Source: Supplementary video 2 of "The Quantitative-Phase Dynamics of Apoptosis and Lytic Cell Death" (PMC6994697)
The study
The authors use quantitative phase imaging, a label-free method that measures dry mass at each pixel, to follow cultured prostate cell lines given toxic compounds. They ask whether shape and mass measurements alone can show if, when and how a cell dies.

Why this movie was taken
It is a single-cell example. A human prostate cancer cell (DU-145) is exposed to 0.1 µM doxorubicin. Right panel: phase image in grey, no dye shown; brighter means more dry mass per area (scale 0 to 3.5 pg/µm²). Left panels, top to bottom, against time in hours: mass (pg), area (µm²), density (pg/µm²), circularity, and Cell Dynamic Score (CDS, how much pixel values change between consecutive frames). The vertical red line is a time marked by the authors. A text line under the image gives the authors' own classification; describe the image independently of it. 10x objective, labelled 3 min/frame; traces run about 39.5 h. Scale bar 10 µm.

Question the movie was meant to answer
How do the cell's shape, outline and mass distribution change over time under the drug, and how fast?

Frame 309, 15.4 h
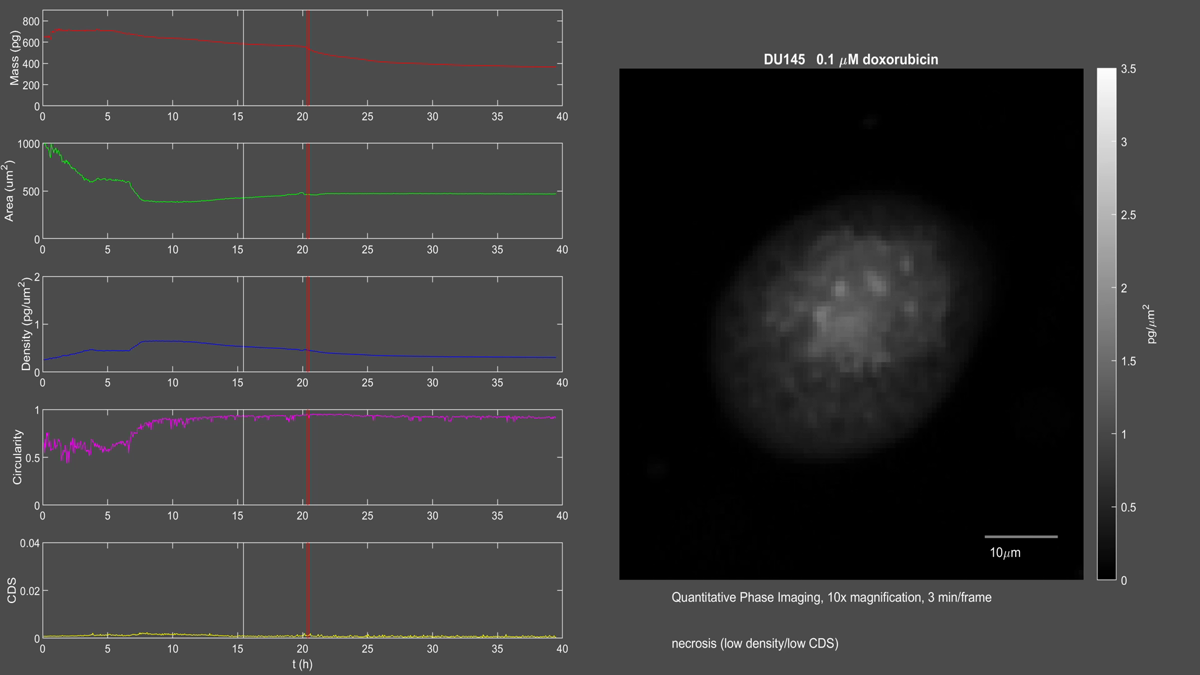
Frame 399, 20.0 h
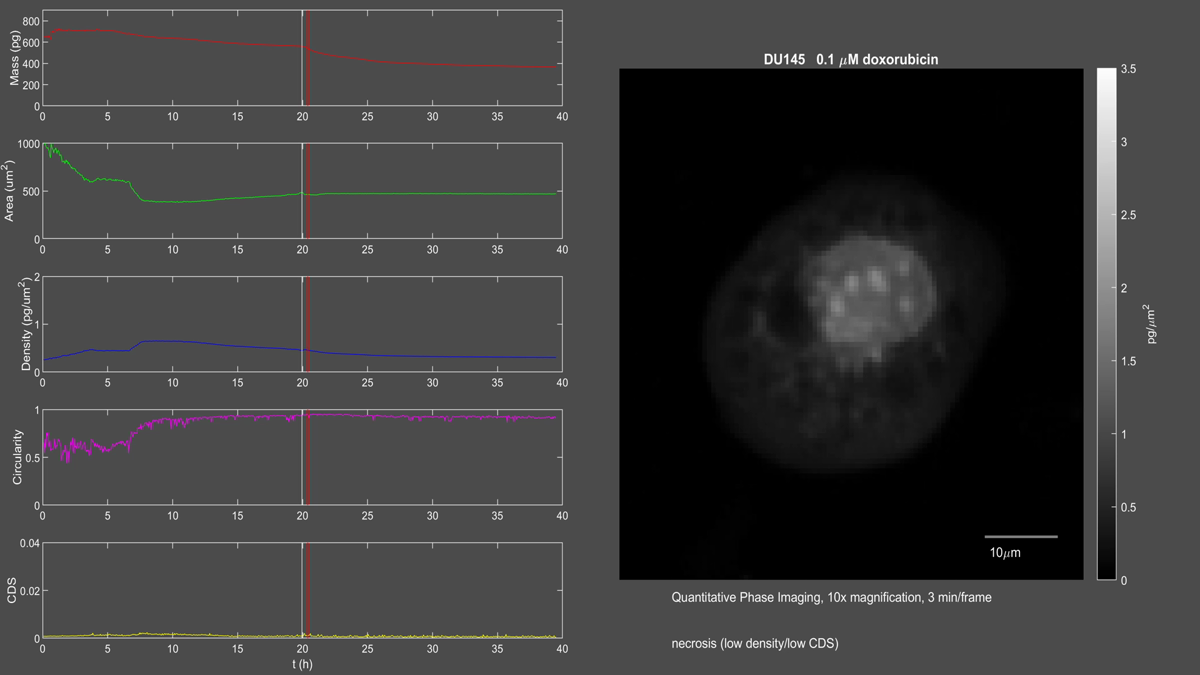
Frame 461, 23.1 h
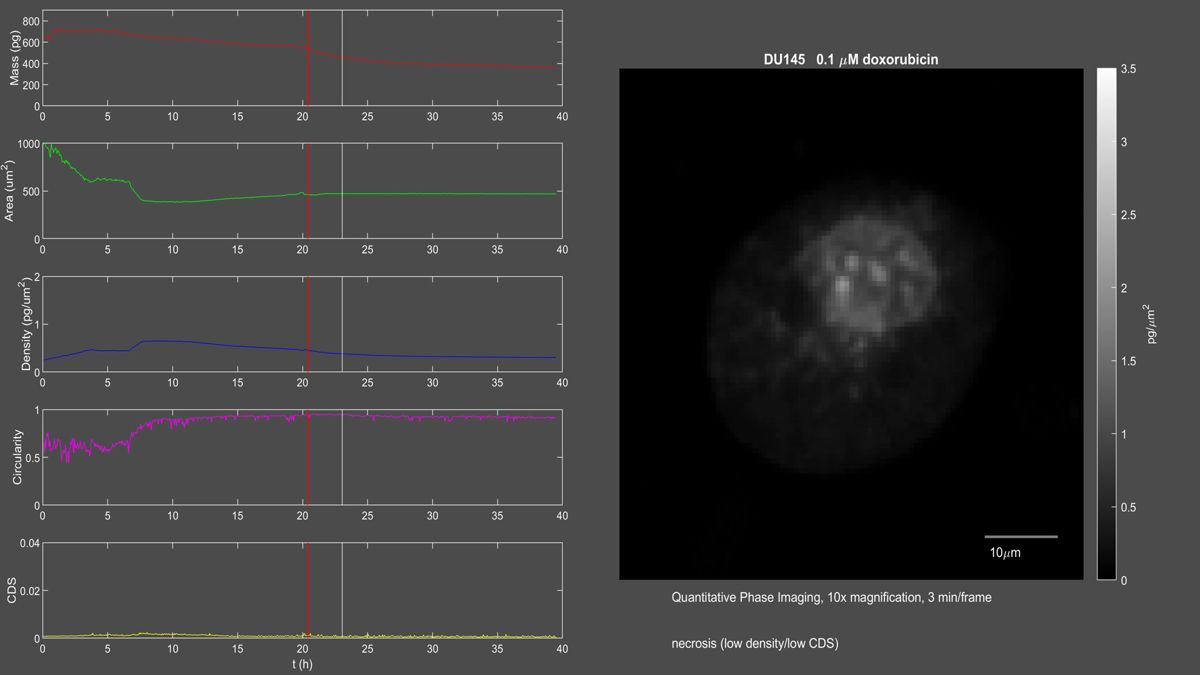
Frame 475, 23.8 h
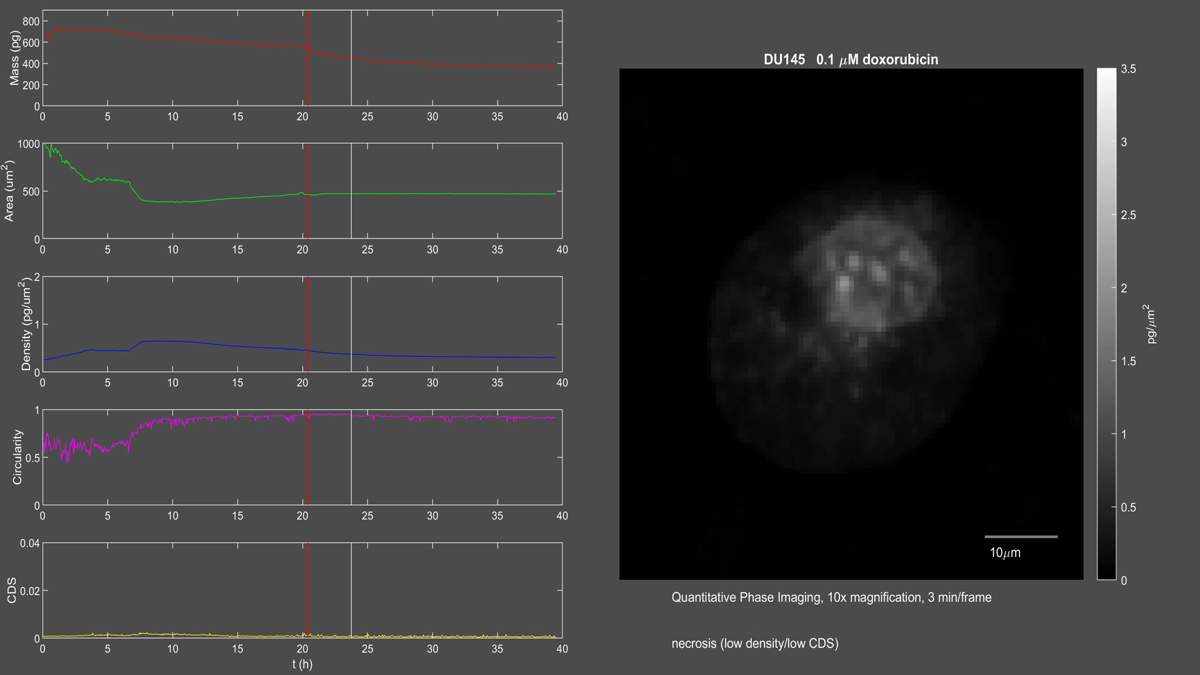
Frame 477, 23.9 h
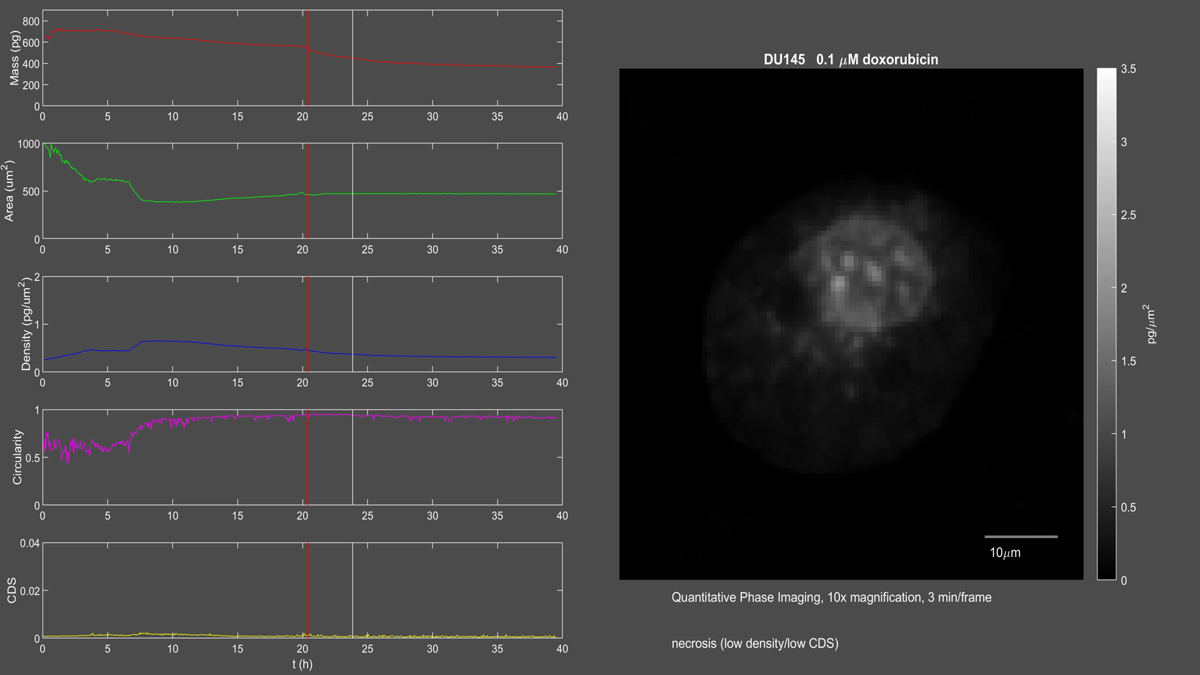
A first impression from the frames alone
The nucleus contracts in about half an hour while the cytoplasm around it swells, just before the membrane fails. Seen: the compact spots inside the sharp nuclear border close up by about 8% between 19.5 and 20.0 h, after hardly moving for hours. The bordered nucleus loses about a tenth of its area and its mass per area rises slightly, while the outer cytoplasm pales and spreads. The contraction finishes by about 20.2 h, just before mass starts to drain, and does not continue as pyknosis. Known: nuclear size depends largely on the balance of macromolecules trapped in nucleus and cytoplasm, and nuclear swelling has been reported in doxorubicin necrosis of kidney cells. Inference: ions such as calcium or magnesium may enter before large molecules leave and compact the chromatin, or nuclear proteins may leak into the cytoplasm first. A brief nuclear contraction could then be an early warning of membrane failure.

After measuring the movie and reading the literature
Nucleus narrows minutes before a dying cell bursts
In the one bursting prostate cancer cell that could be examined, the outline of the nucleus lost about a sixth of its area in half an hour, mostly along one axis and while the cell's last swelling sped up, just before the cell deflated and lost mass.

What is missing comes first: this is one event in one lytic cell. The only other movie has no comparable nucleus, and volume, ions, DNA dye and nuclear proteins cannot be read at these minutes.

The event itself is clear and larger than first described. Compact spots inside the bordered nucleus, nearly still since about 18 h, closed in from 19.6 h. The longest pair fell from 78.0 to 68.0 pixels by 20.0 h and 64.2 by 20.2 h, against step noise of about 0.3 pixels. Between 16 and 30 h the steepest half-hour fall of all four pairs tested lies here, about three to four times anything outside it. The nuclear outline lost 18% of its area; fixed thresholds gave 8-16%. Narrowing up to 20.1 h ran almost wholly along one axis. Mass per area rose about 6%, less than the area loss would give, so projected mass inside the border also fell.

The rest of the cell gives the order. From 19.5 to 19.9 h its outline grew 3.7% and the far cytoplasm paled 5%. At about 20.05 h the outline abruptly shrank 5% and the cytoplasm brightened again. Fast mass loss followed after 20.2 h; the authors mark rupture near 20.4 h. Thus about three quarters of the narrowing came before deflation and one quarter with it. Recovery afterwards was mixed: two distances returned most or all of the way, while two others and the outline did not.

The likeliest cause, inferred, is a terminal osmotic step in which the cytoplasm swells and the nucleus is squeezed or loses water. A pale pocket beside the nucleus grew at first but shrank before the narrowing ended, which speaks against it as the sole press. One-sided strain speaks against uniform ionic compaction alone. Nuclear protein leakage fits the mass shift, but a moving border gives the same sign. Tilt or thickening is not excluded. The first reader's mechanism and early-warning idea therefore remain undecided.

The paper does not report this. It says lytic cells show no significant nuclear shrinkage, from ten-hour Hoechst averages. All seven figures were opened; Fig 6 jumps from 20 h, with dyes dark, to 24 h. The nearest work opened is macrophage pyroptosis, where nuclei condense together with rupture (PMC6294780); doxorubicin necrosis in kidney cells reports swelling (PMC4629133). What is left as new is the order, the one-sidedness and the setting, in a single cell: a new case of a known kind.

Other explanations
1. Tilt, rounding or thickening of the nucleus (about 25%). For: shortening nearly all along x to 403; no z information. Against: rotation alone should keep projected mass, yet it falls 16%; x scale 0.84 needs about 33 degrees of tilt for a flat nucleus. Not excluded.
2. Nuclear macromolecules leave for the cytoplasm first (about 20%, may add to the main reading). For: bordered-nucleus mass falls 8% by 20.0 h and 16% by 20.2 h, mass outside it rises 1125 -> 1233 while the cell total falls about 2%. Against: a retreating border hands pixels to the cytoplasm, and the column includes cytoplasm above and below.
3. Tracking, focus or display artefact (<5%). Spots, border, flow and thresholds agree; effect roughly tenfold noise.
4. Apoptotic pyknosis (<3%). It stops; PI and caspase dye are both dark at 20 h and both bright at 24 h.

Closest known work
Nearest, PMC6294780 (opened): in macrophage pyroptosis Hoechst nuclei round up and their Feret diameter falls together with plasma membrane rupture. Same: nuclear shrinkage tied to lytic membrane failure in live single cells. Differs: gasdermin D macrophages, DNA dye, concurrent with rupture. Left as new: doxorubicin-treated DU-145, label-free, about three quarters of the narrowing before the abrupt deflation and mass loss, one-sided; n = 1.
PMC4629133 (opened): doxorubicin necrosis of HK-2 cells with nuclear swelling, opposite direction, not minute-scale.
PMC9410708 (opened): nuclear size follows colloid osmotic balance in fission yeast; mechanism in principle only.
PMC10390482 (search abstract only): iPLA2-beta induces nuclear shrinkage in caspase-independent death.
PMC6994697 (source, opened): no significant shrinkage in lytic death.

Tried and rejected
Centroid tracking after frame 403: spot D slips and falsely suggests vertical expansion; replaced by template matching. Uniform contraction: rejected up to 403. Full recoil after deflation: rejected, only B-E and D-E recover. Slow drift as the whole explanation: rejected, the half-hour change is 3-4 times the largest elsewhere in 16-30 h. Neighbour cell of video 1: clipped. Fig 6 Hoechst: too sparse. Display clipping: constant 134 grey traced to panel pixels. The plotted mass, area and density (about 550, 475, 0.45) do not agree with each other, so only ratios are used.

